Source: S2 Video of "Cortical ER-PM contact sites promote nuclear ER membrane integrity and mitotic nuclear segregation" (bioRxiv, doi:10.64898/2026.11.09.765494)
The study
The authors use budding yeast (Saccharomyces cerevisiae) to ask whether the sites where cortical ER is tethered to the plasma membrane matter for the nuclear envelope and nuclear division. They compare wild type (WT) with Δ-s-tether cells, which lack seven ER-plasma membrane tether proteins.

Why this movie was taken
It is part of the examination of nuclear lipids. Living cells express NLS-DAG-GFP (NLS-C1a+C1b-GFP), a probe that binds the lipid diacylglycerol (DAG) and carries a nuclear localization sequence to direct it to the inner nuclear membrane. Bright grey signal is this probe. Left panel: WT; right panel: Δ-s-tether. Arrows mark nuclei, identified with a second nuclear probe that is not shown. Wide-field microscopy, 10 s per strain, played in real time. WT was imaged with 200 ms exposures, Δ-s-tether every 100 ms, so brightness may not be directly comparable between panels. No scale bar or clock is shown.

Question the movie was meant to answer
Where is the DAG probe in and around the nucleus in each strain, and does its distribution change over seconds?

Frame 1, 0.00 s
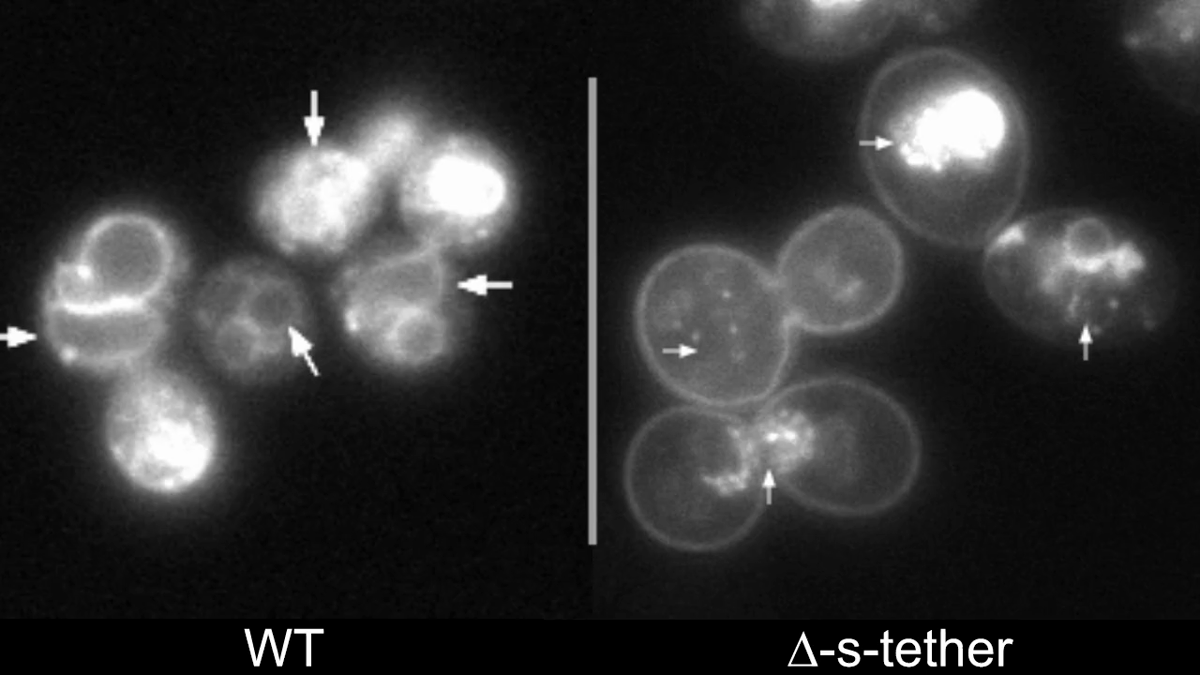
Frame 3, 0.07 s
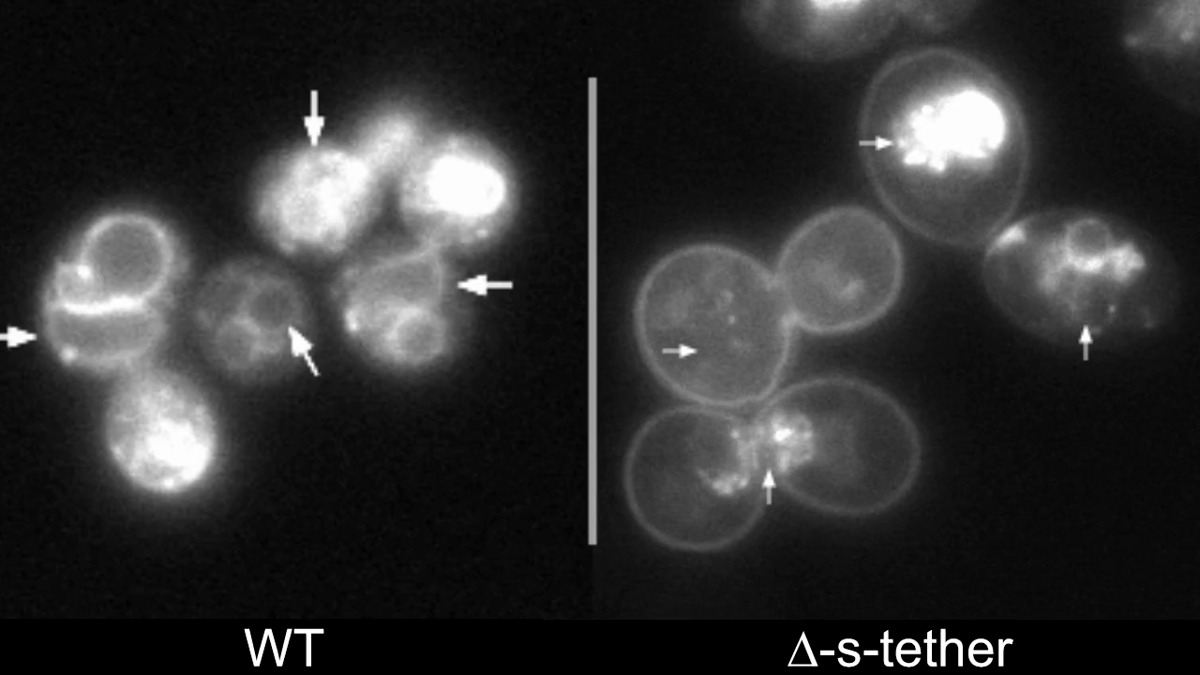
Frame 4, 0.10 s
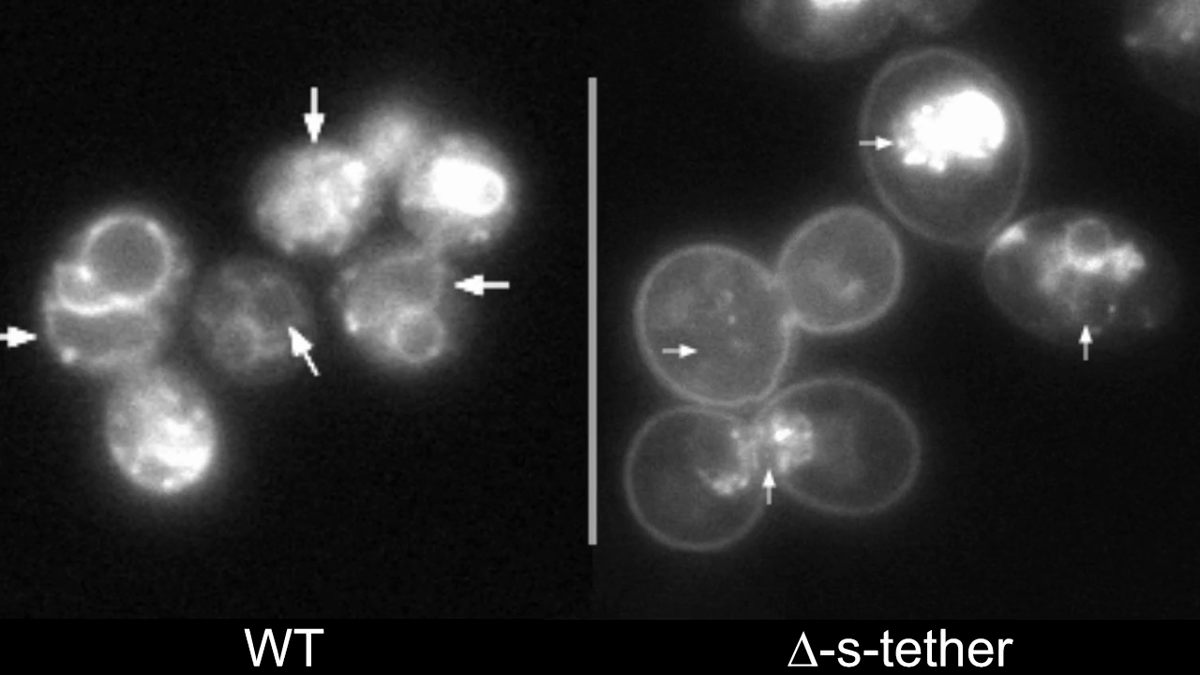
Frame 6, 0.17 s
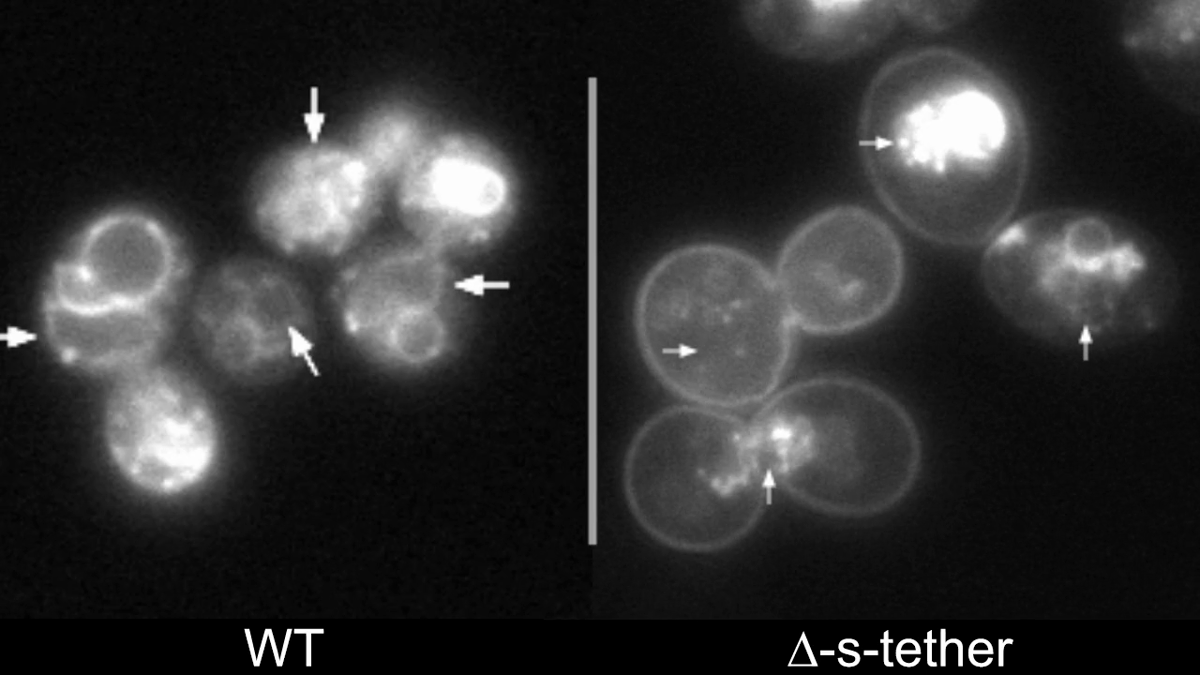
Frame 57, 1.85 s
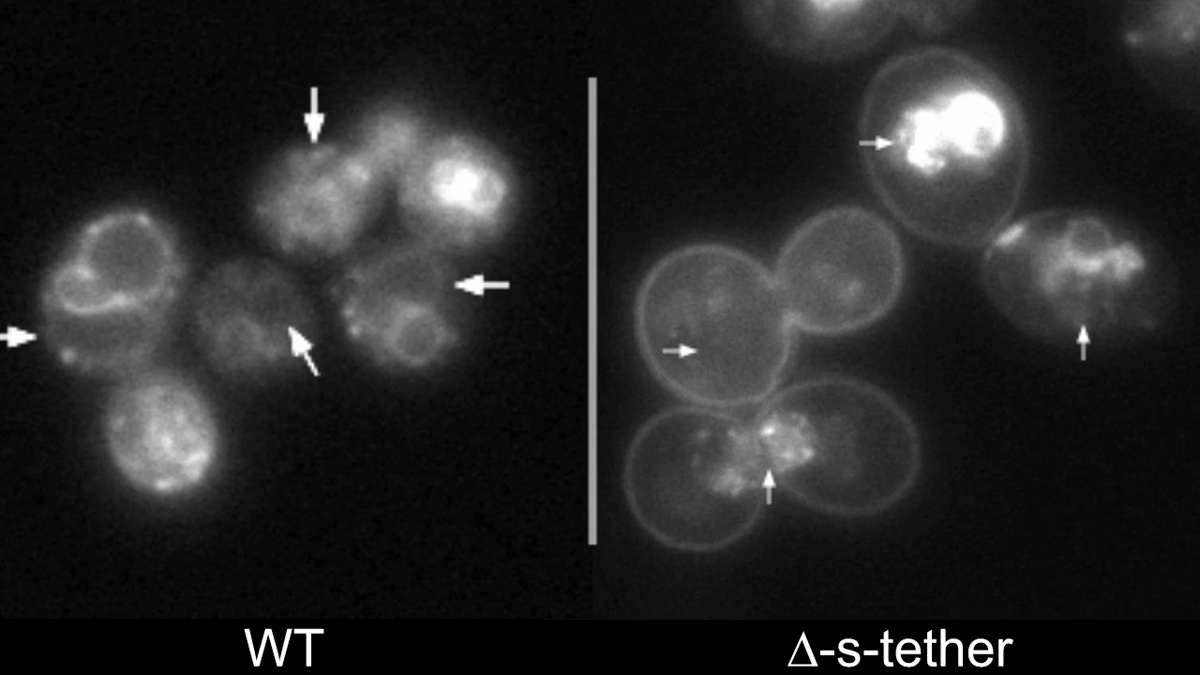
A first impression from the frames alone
DAG-probe puncta reshuffle within 100-200 ms but never leave rounded, nucleus-sized territories. Seen: separate puncta change pattern from one exposure to the next for 10 s, yet each group keeps to its own area; arrowed WT nuclei show no such crowd. Known: this type of probe normally marks a continuous inner nuclear membrane, and can coat nuclear lipid droplets when CDP-DAG synthesis is blocked [PMC6371920]. Inference: loss of ER-plasma membrane tethers may convert a smooth nuclear DAG pool into many small mobile bodies, such as nuclear lipid droplets, vesicles or membrane folds, held inside or on the nucleus. A defect at the cell cortex showing up as particulate nuclear lipid is not an obvious expectation. The main limits are wide-field depth, few cells, and possible probe aggregates.

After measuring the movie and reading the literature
Jittering fat-probe dots already reported by authors
In all four marked cells of a yeast strain lacking the anchors between the endoplasmic reticulum and the cell surface, small dots of a diacylglycerol probe rearrange within tenths of a second; the authors already report this, and the movie alone cannot show that every dot is inside the nucleus or is a lipid droplet.

Yeast cells without ER-plasma membrane tethers accumulate diacylglycerol. Here a nuclear-targeted DAG probe breaks into many bright dots in those cells. The first reader noticed that the dots rearrange between exposures yet stay in nucleus-sized patches.

What cannot be tested comes first. The nuclear channel is not shown, and there is no vacuole dye, neutral-lipid stain or DAG-blind probe. Location, identity and cause are therefore not settled by this movie.

The rapid motion is seen in 4 of 4 arrowed mutant groups. Their pattern is largely lost within 0.2-0.4 s, while a vacuole ring and static blobs in the same panel keep theirs. Simulated diffusing spots match at 120-250 px2/s, roughly 0.2-0.4 um2/s on an inferred scale.

Wild type was compared at the same 200 ms. A comparable fast crowd was shown in 0 of 4 arrowed nuclei: they carry little correlated signal, and wild-type regions with real structure change slowly. One arrowed nucleus was ambiguous, raw fluctuation amplitudes overlap between strains, and the panel bleaches to a third, so absence is weakly tested.

Confinement is only partly as described. One of 4 regions, the top cell, keeps a stable territory; overlap in the other three is 0.28-0.47. In the sparse cell the dots form a crescent and arc around a dark body, and the arrow points at that body. At the junction an unarrowed ring of equally mobile dots surrounds another dark body and is bridged to the arrowed disc. 'Rounded' and 'never leave' overstate it.

The likeliest reading is small lipid bodies diffusing in nuclei, some indented by a vacuole. The authors scored such particles against a nuclear PA probe in 81% of mutant and 2.6% of wild-type nuclei, and saw intranuclear droplets by EM in 34% of sections. Video S1 shows crescent-shaped nuclear signal. A vacuolar or perivacuolar origin for some dots remains open, because the probe also marks vacuoles and DAG puncta there are known. The EM example is one clump, not many separate dots, so that match is unproven (inference).

The finding is not new. The preprint gives it in Results, Discussion, S2 Video and S2 Figure with the same explanation, and sensor-coated nuclear droplets were known in another yeast mutant. This check adds a rough mobility and the geometry around dark bodies. Neither other movie uses this probe; S2 Figure has one more similar field.

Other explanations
1. Puncta in or around a vacuole (autophagic bodies, microautophagy products, DAG-rich vacuole-associated structures) in at least some cells: about 0.25. For: the probe marks vacuole and plasma membrane; DAG puncta at vacuoles are published (PMC7403446); two moving groups lie around dark round bodies, one unarrowed. Against: the authors' PA-probe scoring; a 100 nm-radius particle in water should move several times faster than estimated (inference); no published vacuolar comparison was found. Needs a vacuole marker; not run.
2. Probe aggregates or expression-level bodies: about 0.12. For: the envelope signal itself is 4.7-fold higher in Δ, the top cell saturates and no DAG-blind probe was used. Against: 81% v 2.6% strain difference, which expression could partly explain. Needs the C1 mutant; not run.
3. Folds or vesicles attached to the nuclear membrane: about 0.06. Against: pattern lost within 0.2-0.4 s across filled discs. Needs EM or 3D; not run.
4. Imaging artefact: about 0.02. Against: static structures and background behave differently under identical processing.

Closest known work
Source preprint (opened): same cells, same finding, same preferred explanation. Left as new: only a rough mobility estimate and the crescent/ring geometry.
PMC6371920 (passages opened), nearest independent paper: NLS-DAG sensor at the inner nuclear membrane, and PA/DAG sensors on nuclear lipid droplets, typically one or two large droplets per cell after Cds1 block. Differs in cause and number; no fast motion found in the passages read.
PMC6859503 (passages opened): intranuclear lipid droplets in yeast; no tether loss.
PMC7403446 (passages opened): DAG puncta at yeast vacuoles, basis of the main rival.
PMC9410708 (passages opened): motile 40 nm protein particles in fission-yeast nuclei; not lipid.
PMC5983861 and PMC10470028 (passages opened): lipid defects of this strain; no motile nuclear puncta found in the passages read.

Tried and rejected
Space-time correlation width fits were unstable beyond lag 2 and the control box overlapped the moving disc; replaced by correlation ratios, simulation and new controls and a matched 200 ms test including WT. Undetrended autocorrelation was confounded by bleaching and arrow pixels. Lag 1/lag 0 was not used for mobility because noise differs among regions. The noise spectrum gave no sharp native pixel size, so the scale stays inferred. Searches for nuclear rheology and vacuolar Brownian bodies gave no comparable number.

